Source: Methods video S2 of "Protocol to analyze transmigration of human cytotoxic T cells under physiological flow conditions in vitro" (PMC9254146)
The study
The authors describe an assay in which human CD8+ cytotoxic T cells (CTL), isolated from blood and rested overnight, are flowed over a monolayer of human umbilical vein endothelial cells (HUVEC) in a fibronectin-coated microchannel. CTL behaviour is scored by live imaging.

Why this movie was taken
It is the control without inflammatory stimulation; the HUVEC received no TNFα. One million CTL were injected into the flow. Single panel, phase contrast, no fluorescent labels. HUVEC form the sheet filling the field; CTL carried in the flow appear as white spots. In this assay, CTL on top of the endothelium look bright and those beneath it homogeneously dark. The protocol uses about 0.7 dyne/cm² shear, with flow running vertically in the image in either direction, and recommends recording 15 to 30 min at 5 to 10 s intervals; exact timing of this movie is not stated. Scale bar 100 µm.

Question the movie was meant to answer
How do CTL behave when flowed over an endothelial monolayer that has not been stimulated with TNFα?

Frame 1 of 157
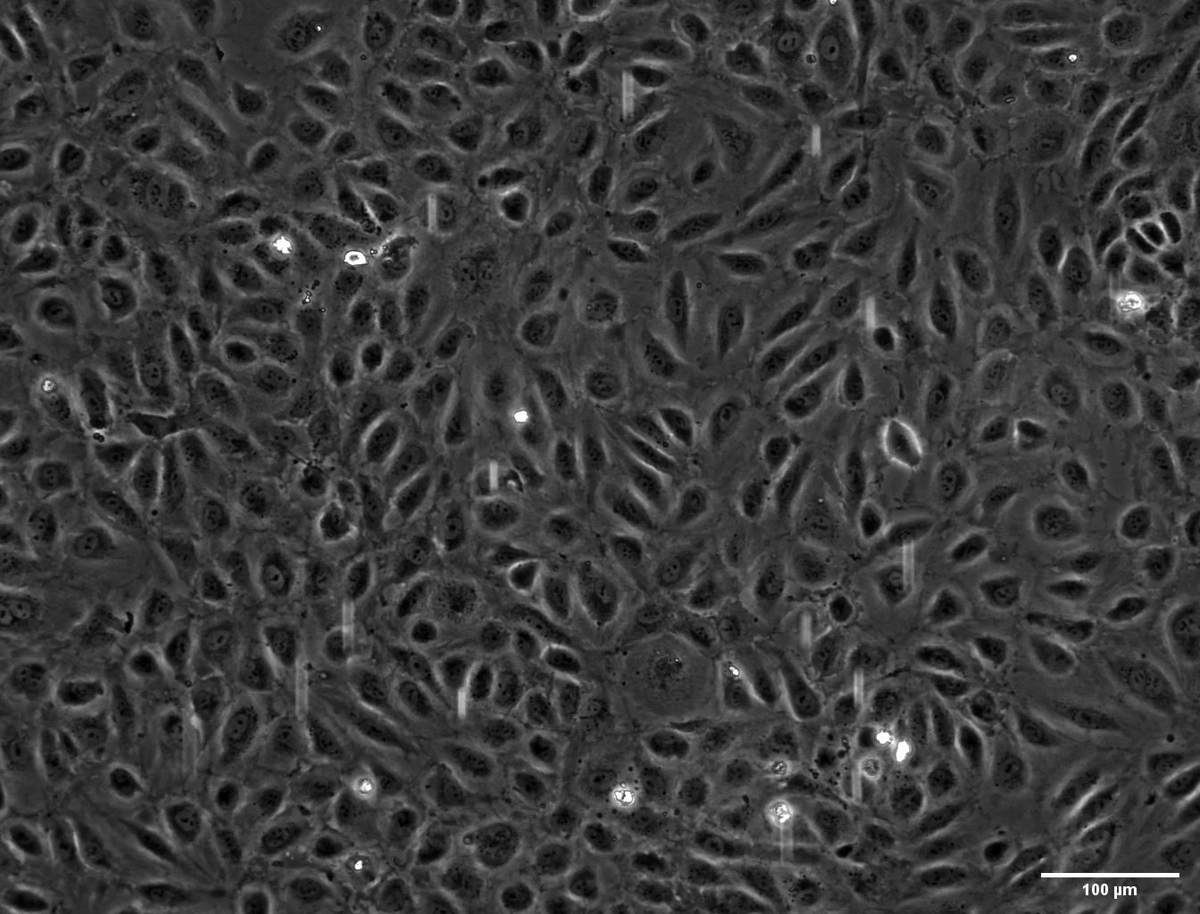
The HUVEC form a resting model vessel wall, and human CTL pass over it in the flow. In inflamed vessels, leukocytes leave the blood stepwise: selectins slow them, chemokines activate their integrins, LFA-1 and VLA-4 then grip endothelial ICAM-1 and VCAM-1, and the cells crawl and squeeze through the layer. TNFα, acting largely through NF-κB, makes endothelium display E-selectin and VCAM-1 and much more ICAM-1. These HUVEC received none, so the movie tests whether CTL find enough grip on quiescent endothelium to stop against shear.

The endothelium is essentially confluent, with closely apposed, spread cells and a few very large ones. Their long axes point in many directions, so the sheet has not aligned with this flow; alignment typically takes many hours of higher shear.

CTL are already arriving. They appear as parallel vertical streaks about one lymphocyte wide and several cell diameters long, because each travels that far during the exposure, as expected for cells carried along rather than held. A dozen or so round or irregular bright bodies are sharp, hence momentarily still. Some could be arrested CTL, but the larger, granular ones are probably dying, rounded endothelial cells or debris; whether they persist will help tell. No homogeneously dark, transmigrated CTL is identifiable yet.

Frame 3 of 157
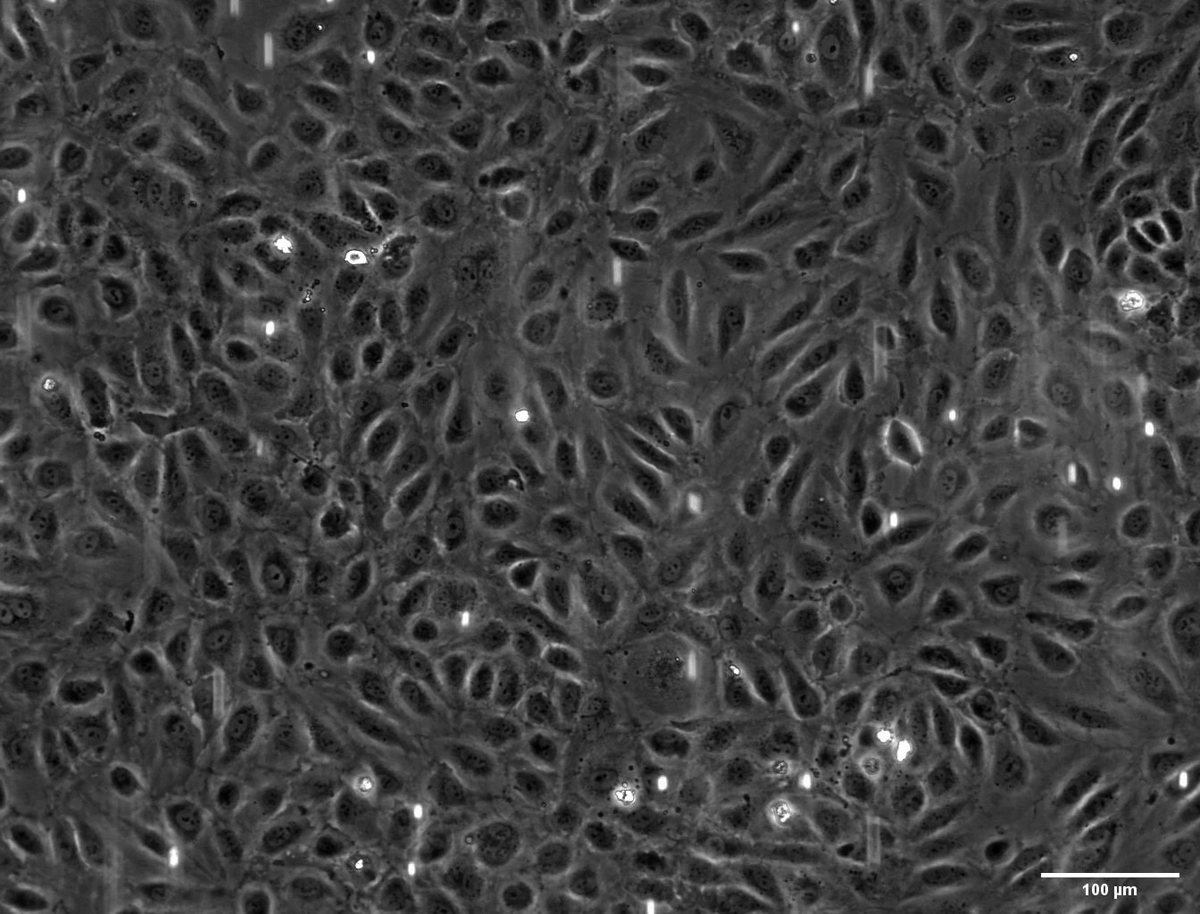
CTL are now travelling in the slow fluid just above the endothelium as well as higher in the stream. About fifteen appear as short, bright, sharp dashes only slightly longer than a lymphocyte, while others still leave long, faint streaks. Since both occur in the same frame, a change in pump speed alone cannot explain the difference. In laminar flow, velocity falls toward the wall, so the short-dash cells have probably settled close to the HUVEC surface, where they could sample it for ligands.

Being near the wall is not the same as being captured. The dashes are still stretched along the flow, and none can be matched to a CTL in the earlier frame, so brief tethering or rolling cannot be told from free drift. The bright bodies that were sharp before remain in place. That favours dying HUVEC or debris for the granular ones, although the small smooth one near the centre could be an attached CTL. The endothelium is otherwise unchanged.

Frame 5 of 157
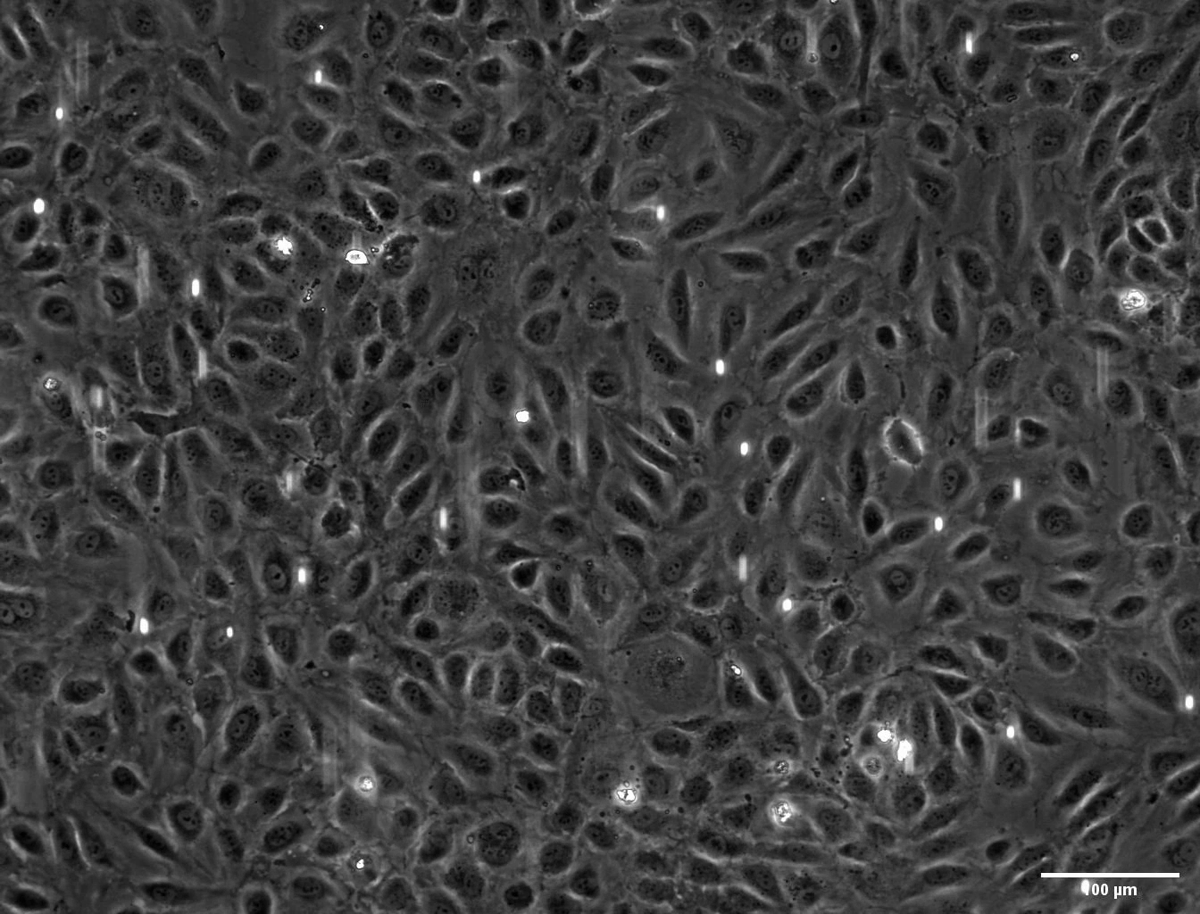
The quiescent endothelium is still failing to hold the CTL that pass along it. Roughly as many short, bright near-wall cells are present as before, but none lies where one lay in the previous view, so the whole near-surface population appears to have been swept on and replaced. A firmly arrested CTL, held by integrins on ICAM-1 or VCAM-1, would have stayed put and sharpened into a round spot. Resting HUVEC carry some ICAM-1 but little VCAM-1 or E-selectin, so contacts probably occur without slowing the cells enough for their integrins to engage. Tethers shorter than the gap between frames would be missed.

The small smooth body near the centre has still not moved, flattened or darkened. It could be a CTL stuck without crawling, or debris. The clustered granular bodies also persist, supporting dying HUVEC. The monolayer remains closed, with only slight changes in the outlines of some cells, and no CTL is visible beneath it.

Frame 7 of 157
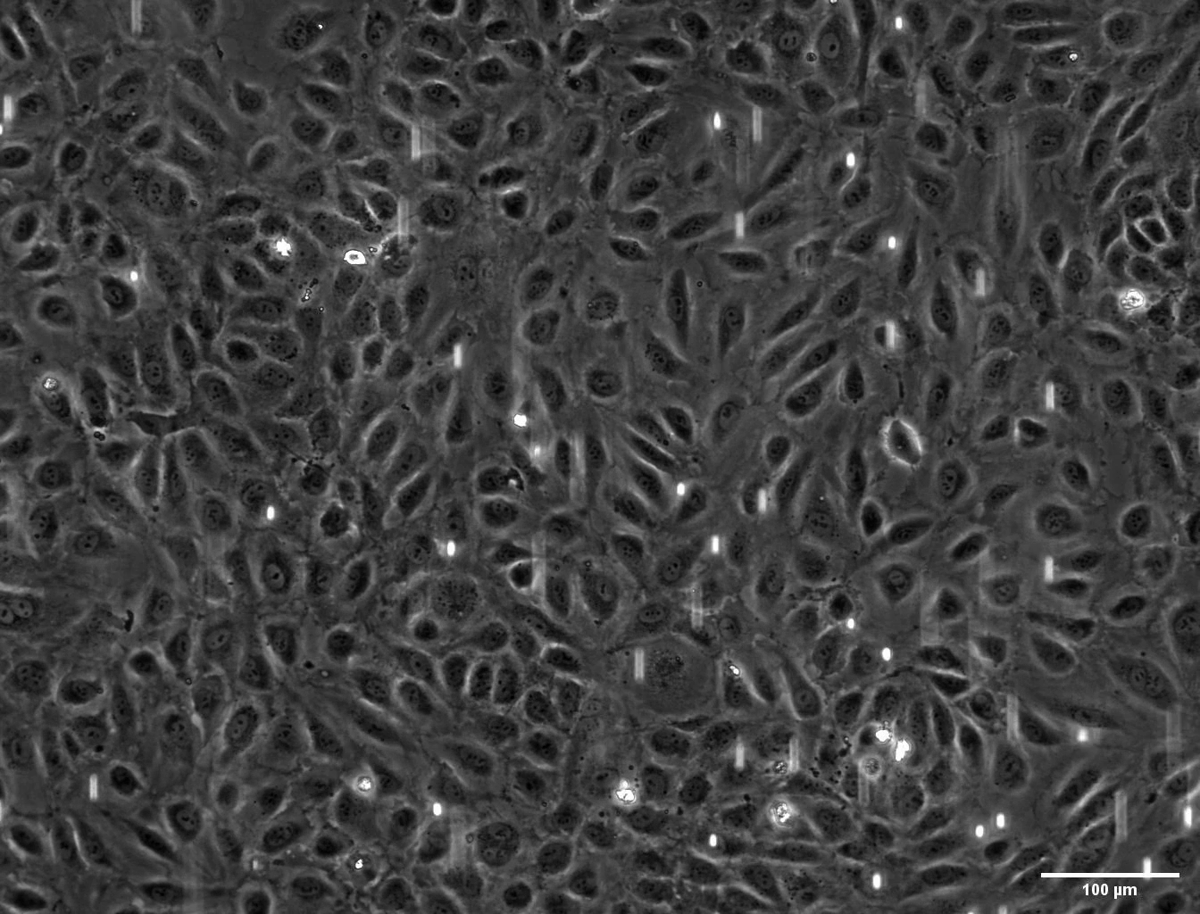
The unstimulated endothelium still captures almost none of the CTL that reach it. Roughly twenty near-wall cells are again visible as short dashes, and none sits where one sat before, so the population has turned over once more. Their streaks grade from barely longer than a lymphocyte to several cell lengths, as expected from a continuous range of heights in the shear flow rather than a separate, adhesion-slowed group. Brief selectin- or integrin-mediated tethers could still occur between frames.

The small body near the centre is the exception: its outline has become more lobed and it has shifted by about 3 µm relative to the neighbouring HUVEC, along the flow axis. This makes an attached, living CTL more plausible, though debris slipping in the flow would look similar. It remains bright, hence above the layer. Another bright body, to its upper left, has also changed outline and edged about 1 µm the same way, but its identity is unclear. The monolayer stays closed, with no identifiable CTL beneath it.

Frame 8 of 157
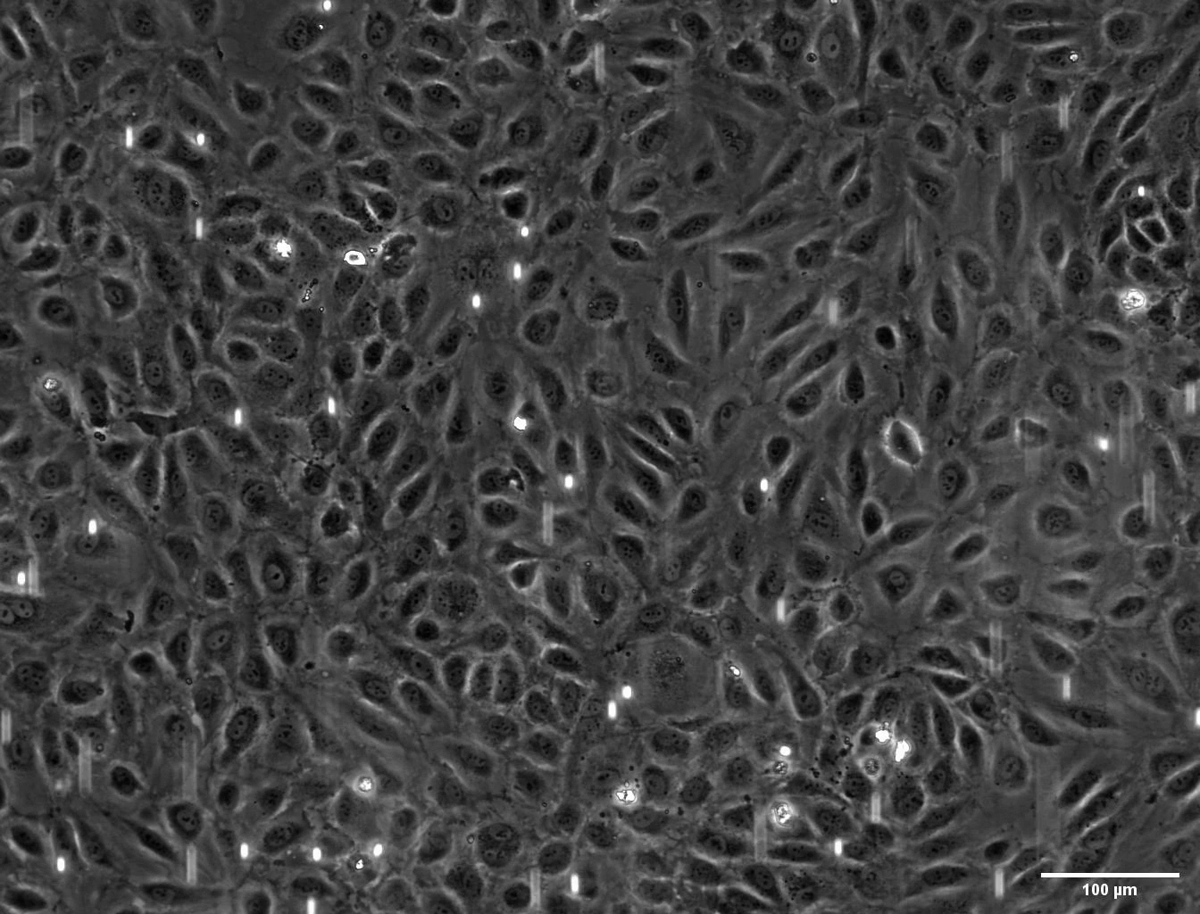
The resting endothelium still does not keep the CTL, and this comparison sets a tighter limit because the two frames are consecutive. About twenty CTL are again passing close to the HUVEC as short dashes, yet none matches a cell from one frame earlier. Any tether therefore ends within a single frame interval. At the protocol's nominal shear, a freely drifting near-wall lymphocyte should cover roughly 200–300 µm per second, so at 5–10 s intervals it would cross the whole field between frames. Complete turnover therefore needs no adhesion, although it cannot exclude sub-second contacts.

One compact, nearly round CTL-sized body has appeared beside a granular, probably dying HUVEC. It is barely stretched by flow, so it could be slowed or snagged there, or just passing close to the wall; only persistence would show capture. The small central body remains bright and slips about 2 µm further along the flow axis while its HUVEC neighbours stay put. A crawling CTL or a loosely held body nudged by shear would both do this. The monolayer is closed, with no CTL identifiable beneath it.

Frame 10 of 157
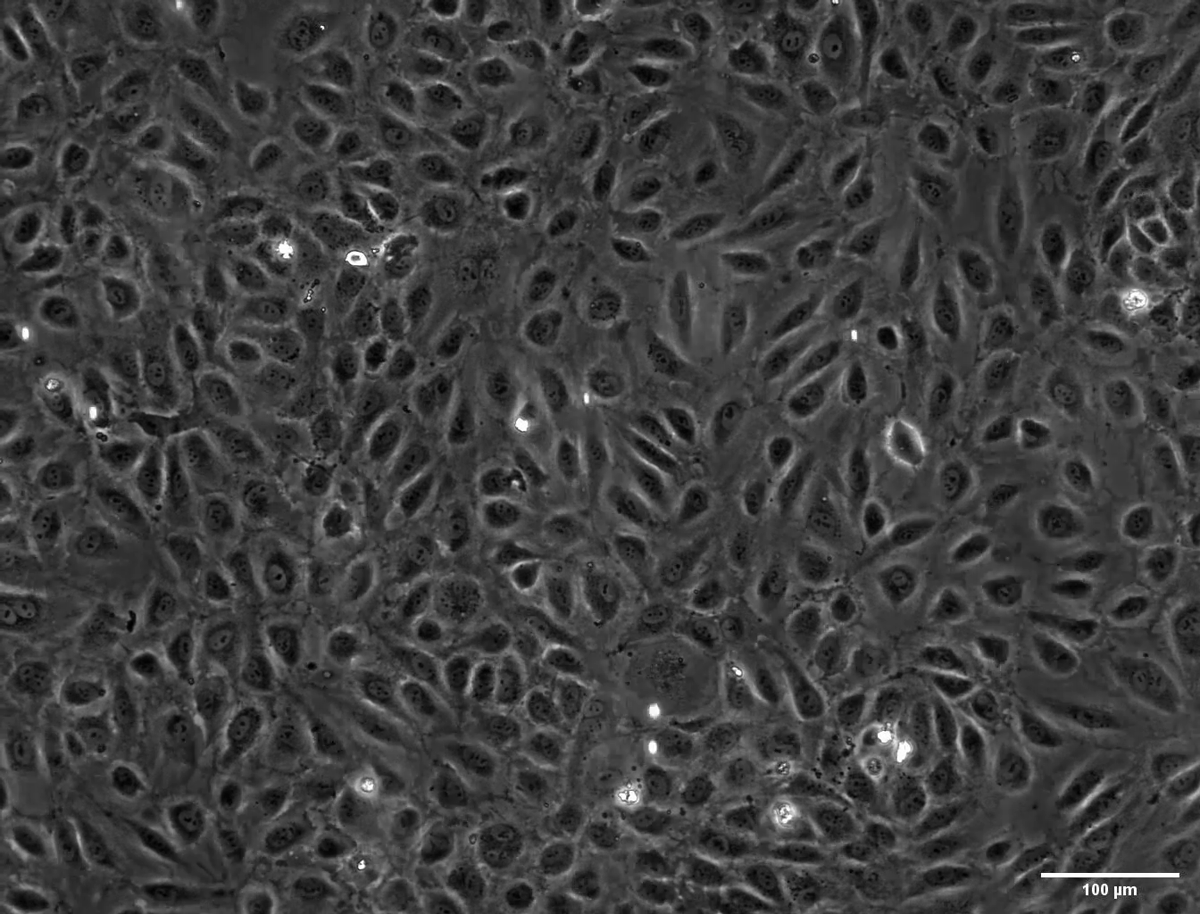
The supply of CTL has dropped sharply, and the cells that passed earlier have left no adherent population on the resting endothelium. Only about half a dozen short near-wall dashes remain, compared with more than twenty before, and the long streaks of faster cells are almost absent. This could be the tail of the injected bolus: in laminar flow, cells higher in the channel clear first, while those near the wall lag. A gap in the suspension or a brief slowing of the pump could look similar.

None of the remaining CTL matches an earlier position. The compact body beside the granular HUVEC has gone, so it was passing or only briefly slowed, not firmly arrested. Two CTL-sized bodies near the very large HUVEC are only slightly stretched and remain candidates until they persist.

The small central body stays bright and moves by less than 1 µm relative to its neighbours, so its roughly 5 µm slide over the preceding frames has nearly stopped. Such a short slip fits a loosely attached body at least as well as a crawling CTL. The monolayer remains closed, with no identifiable CTL beneath it.

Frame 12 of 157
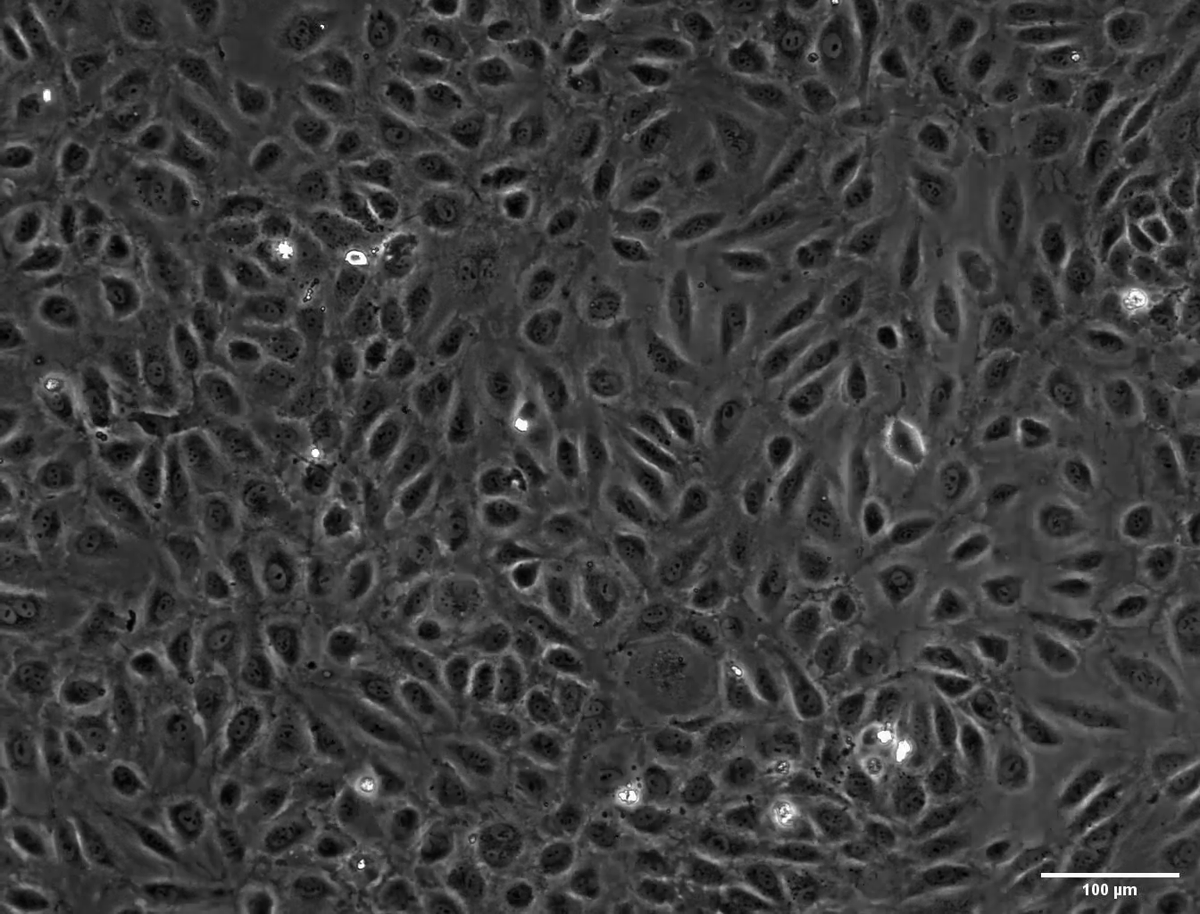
The stream of CTL has nearly run out, and the resting endothelium has kept none of the last cells I flagged. The two CTL-sized bodies near the very large HUVEC, which I held as candidates for arrest, are gone, so at most they were slowed briefly. Only about two new CTL-sized bodies are visible, and the long streaks are absent. This continued decline favours the tail of the injected bolus over a short gap, though a longer gap or slowing of the pump remains possible.

One newcomer, to the left of the small central body, is compact and almost unstretched beside a dark, debris-like patch between HUVEC. It could be a CTL held by basal ICAM-1 or snagged on rough material, or simply a slow passer-by. The other is slightly elongated along the flow, as expected of drift.

The central body and the granular, probably dying HUVEC stay put. The monolayer remains closed, with no identifiable CTL beneath it.

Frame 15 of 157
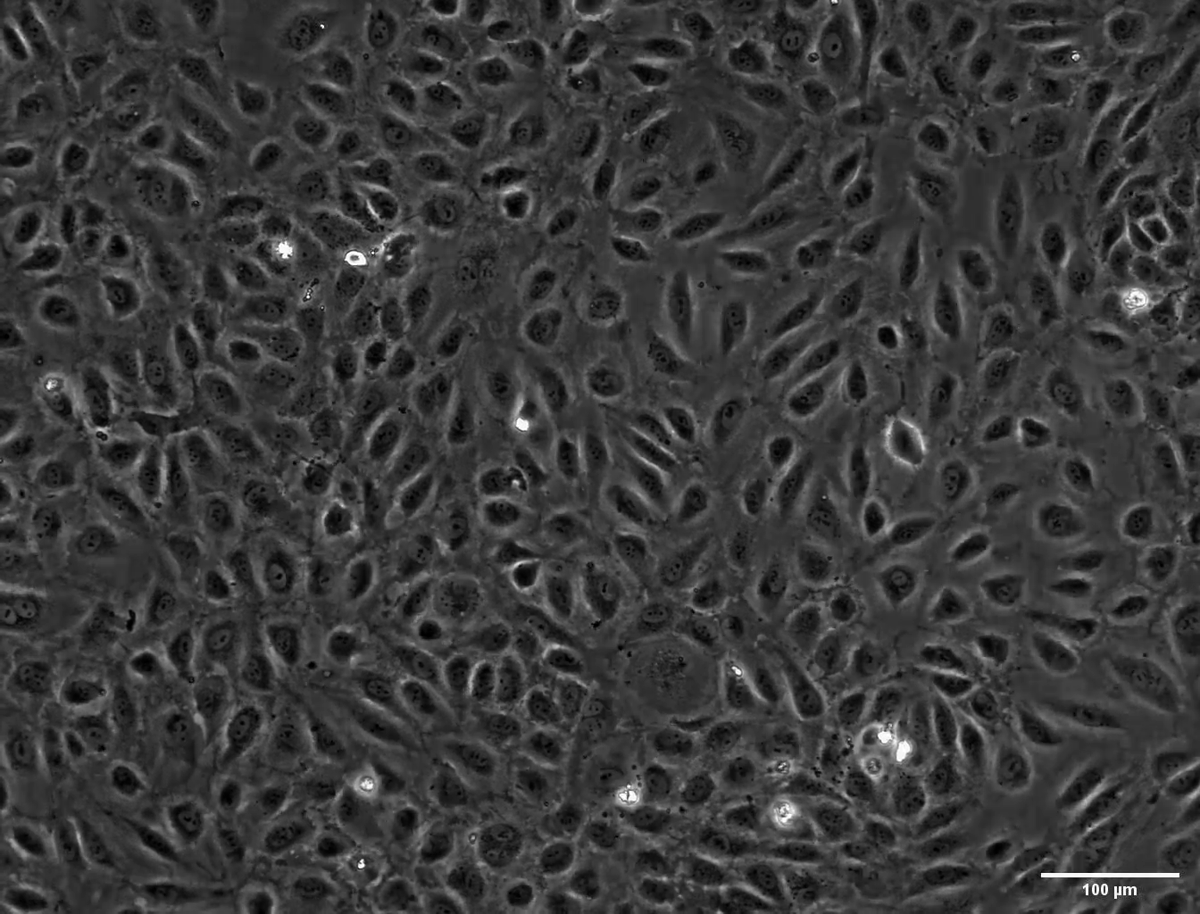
The resting endothelium has let the last visible CTL go. Both newcomers are missing, including the compact one beside the debris-like patch, so that contact was brief or the cell was only drifting past. It did not mature into stable integrin-mediated arrest. No new CTL follows, either as a short dash or as a long streak. This strengthens the case that the bolus has passed, although a gap in the suspension is still possible. A stopped pump fits poorly, because cells near the wall would then have settled and stayed in view.

With no passing cells to confuse the count, every remaining bright body matches one present earlier, so none of the CTL seen streaming by has stayed. Low basal ICAM-1 with little VCAM-1 or E-selectin probably explains this, but the movie shows only the lack of retention. The small central body remains bright and in place, its identity still open. The HUVEC sheet stays closed, with no identifiable CTL beneath it.

